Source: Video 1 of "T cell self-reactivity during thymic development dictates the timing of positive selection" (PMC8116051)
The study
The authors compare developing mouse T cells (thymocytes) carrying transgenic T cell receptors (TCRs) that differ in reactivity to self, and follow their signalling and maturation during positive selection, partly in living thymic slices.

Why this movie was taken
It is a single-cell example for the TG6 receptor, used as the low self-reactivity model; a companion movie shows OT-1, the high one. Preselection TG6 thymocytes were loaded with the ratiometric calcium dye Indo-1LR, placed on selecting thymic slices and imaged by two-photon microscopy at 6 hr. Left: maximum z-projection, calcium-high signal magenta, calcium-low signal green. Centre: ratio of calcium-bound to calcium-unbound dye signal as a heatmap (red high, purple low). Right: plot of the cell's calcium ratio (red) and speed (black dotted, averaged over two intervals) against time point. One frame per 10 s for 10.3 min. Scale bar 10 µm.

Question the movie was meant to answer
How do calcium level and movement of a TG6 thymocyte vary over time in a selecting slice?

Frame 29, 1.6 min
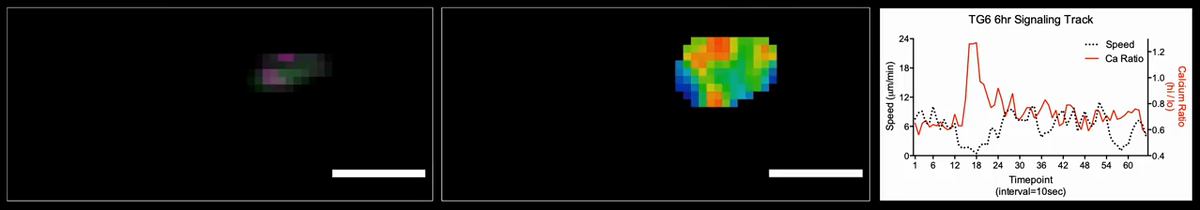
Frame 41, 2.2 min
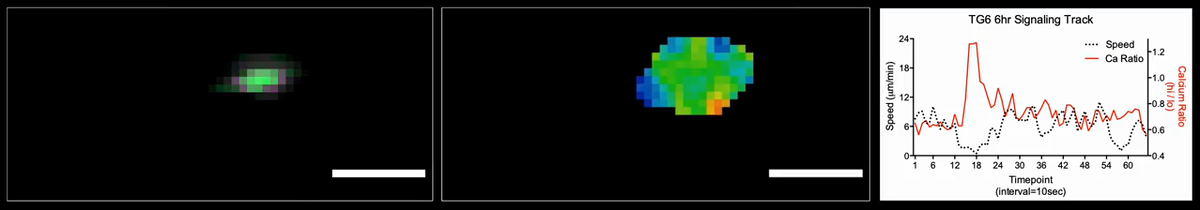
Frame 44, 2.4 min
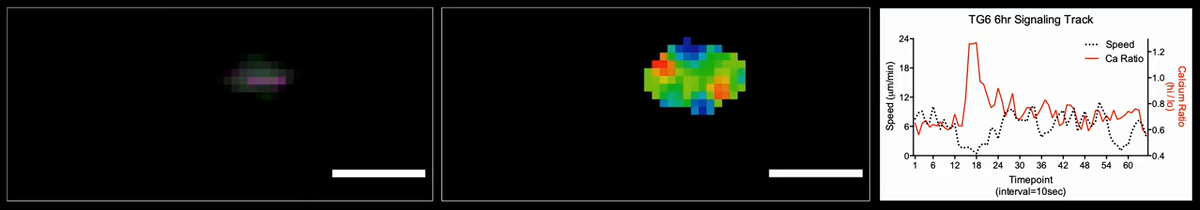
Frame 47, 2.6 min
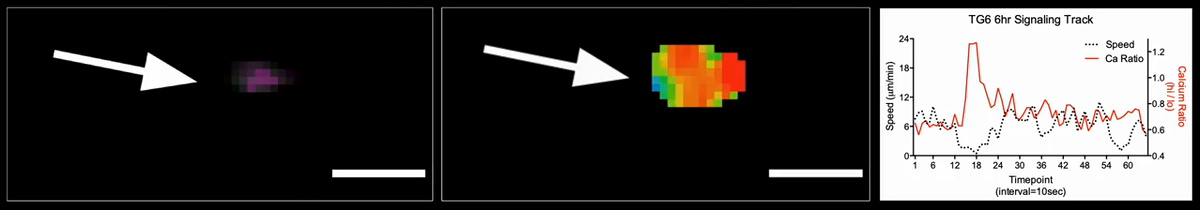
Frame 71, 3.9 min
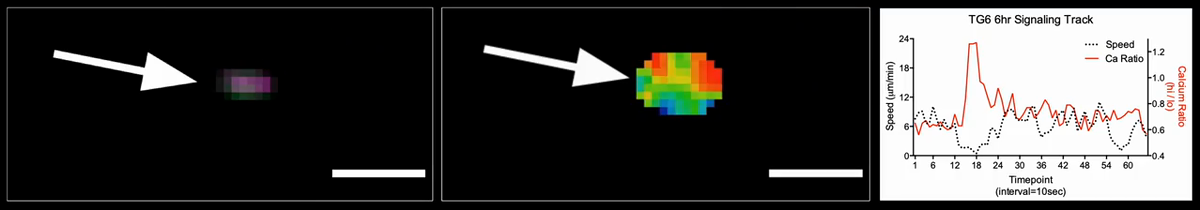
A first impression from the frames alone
Arrest and calcium rise begin together, but the plot puts the slowing 20-30 s earlier. Seen: in the images the cell still advances about 1.5 µm between 2.0 and 2.2 min, then stops at 2.4 min as the Indo-1 average starts to climb. The plotted speed is already about 2 µm/min near timepoints 13-15, before the peak at timepoints 16-18. Inference: if the plot is right, a mechanical stop or adhesion precedes calcium, so calcium cannot start the arrest and a stalled contact might enable weak TCR signalling. If the images are right, the two begin within one 10 s step. This order matters for how a weakly self-reactive receptor gets enough dwell time to signal.

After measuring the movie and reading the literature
Early slowing in plot is probably averaging shift
In this one cell the stop and the calcium rise begin within about one 10-second frame, and the plot makes the stop look 20-30 seconds early, probably in part because its averaged speed curve is drawn about one frame ahead of the calcium curve.

A T cell precursor that meets a self-ligand often pauses while its calcium rises. If the pause came first, it could give a weak receptor extra time to signal. No causal test can be run here: the movie shows one event in one cell, projected to 2D and sampled every 10 s. The order of stop and calcium is therefore not settled.

The observation is correct. Across the 62 distinct images the cell moves at about 5 µm/min up to image 14, then at 0.4-1.3 µm/min from image 14 to 15. Its calcium ratio is 0.67 at image 14, 1.04 at 15 and 1.75 at 16, against a baseline of 0.78 ± 0.09, maximum 0.99. Stop and calcium begin within one step, and a lead of up to 10 s for the stop is possible. The plot instead draws the slowing at time point 13, two to three points before calcium.

The plotted lead is probably in part a display effect. Calcium in the plot agrees with the images at lag 0 (r = 0.91), whereas centred image speed agrees best one point early. Methods say speed was averaged over two time points; averaging the next two steps would shift it this way, but the direction is not stated. The shift persists with the event left out in 2 of 2 movies. It is strong in the OT-1 movie but weak in this one, where a correctly centred plot would give it by chance in 5% or 24% of simulations, depending on the panel. I put it at 70%, and it explains about 10 s of the 20-30 s.

Evidence on order conflicts. For a stop first, the OT-1 images show slowing at images 17-19 before clear calcium at 19-20. Against it, the OT-1 plot shows calcium up while 3D speed is still 6-7 µm/min, and the paper's aligned average of 25 TG6 cells shows no evident slowing beforehand. This cell also slows near time points 57-59 at baseline calcium, so chance pairing is possible, and TG6 cells at 6 hr show no significant pause.

The nearest work already asked this question. In thymic slices with strong ligand, calcium and stopping occur together in under 30 s (PMC3660248). In lymph-node T cells the velocity minimum follows the calcium rise by about 5 s (PMC5747518).

What remains is a caution: in these two plots speed and calcium should not be compared for order within about 20 s. The biological inference that a stall enables weak signalling is neither shown nor excluded.

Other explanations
Order percentages (1-4) are separate from the 70% above.
1. One contact starts stop and calcium together, about 45%. For: both begin between images 14 and 16; Dzhagalov 2013 aligned tracks, both complete in under 30 s. Against: not resolved here.
2. Calcium first, below the sampling time, about 30%. For: Dong 2017, velocity minimum about 5 s after aligned rise, n=39; OT-1 plot has calcium up at tp20-21 with speed 6-7 µm/min. Against: no V1 image shows raised calcium in a moving cell.
3. Stall first, enabling calcium, about 15%. For: V1 first still interval is 14→15 and first certain calcium image is 16; in the V2 IMAGES speed falls from 6-7 (images 13-17) to 1.1-4.8 µm/min in steps 17→19, while calcium is 1.03, 0.92, then 1.23 and 1.84 at images 17-20, a lead of about 10-20 s in 1 of 1 OT-1 event. Against: the V2 plotted 3D speed contradicts this; the aligned mean of 25 TG6 cells at 6 hr shows no evident slowing before onset (by eye), though averaging across cells could hide it.
4. Coincidence of a spontaneous slow phase with calcium, about 10%. For: the same TG6 cell slows to 1.6-2.1 µm/min at tp57-59 with ratio about 0.7; TG6 cells show no significant pause at 6 hr.
5. Whole plot shifted against images: rejected in V1 (calcium lag 0), but V2 calcium is +1 tp.

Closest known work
Nearest: PMC3660248 (Dzhagalov 2013, opened): Indo-1 F5 thymocytes in thymic slices, tracks aligned to first raised calcium; calcium and stopping occur together, complete in under 30 s. Same preparation, dye and question; differs in strong negative-selecting peptide. PMC5747518 (Dong 2017, opened): lymph-node T cells, calcium peak precedes the velocity minimum (about 5 s after aligned rise, n=39); differs in mature cells without added antigen. PMC8116051 (source, opened): aligned averages for these TG6 cells. Cited by the source, not opened: Bhakta and Lewis 2005, Melichar 2013, Ross 2014. PMC6277225 (ERK and thymocyte motility): abstract only. What is left as new: only the caution that speed and calcium in these two plots are offset by about 10-20 s.

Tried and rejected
Corrected from my first draft: I had cited the OT-1 movie as showing calcium first; that holds for its plot, not its images. Whole-plot shift rejected for V1. Centred, backward and single-step speed models fit V1 worse than forward averages with left-panel centroids. The event-excluded test kept the -1 lag in both movies but V1 correlations were low; the centred-plot null was 5% and 24%. Calcium lag after the event (image 46 on) is not determinable in either movie. Automatic reading smeared the steep fall (tp12 5.1, tp13 3.5), so tp1-30 were re-read by hand. Images after 52 were left out of V1 lag fits because the cell leaves the crop. Eight literature searches found no thymocyte study of stop before calcium.

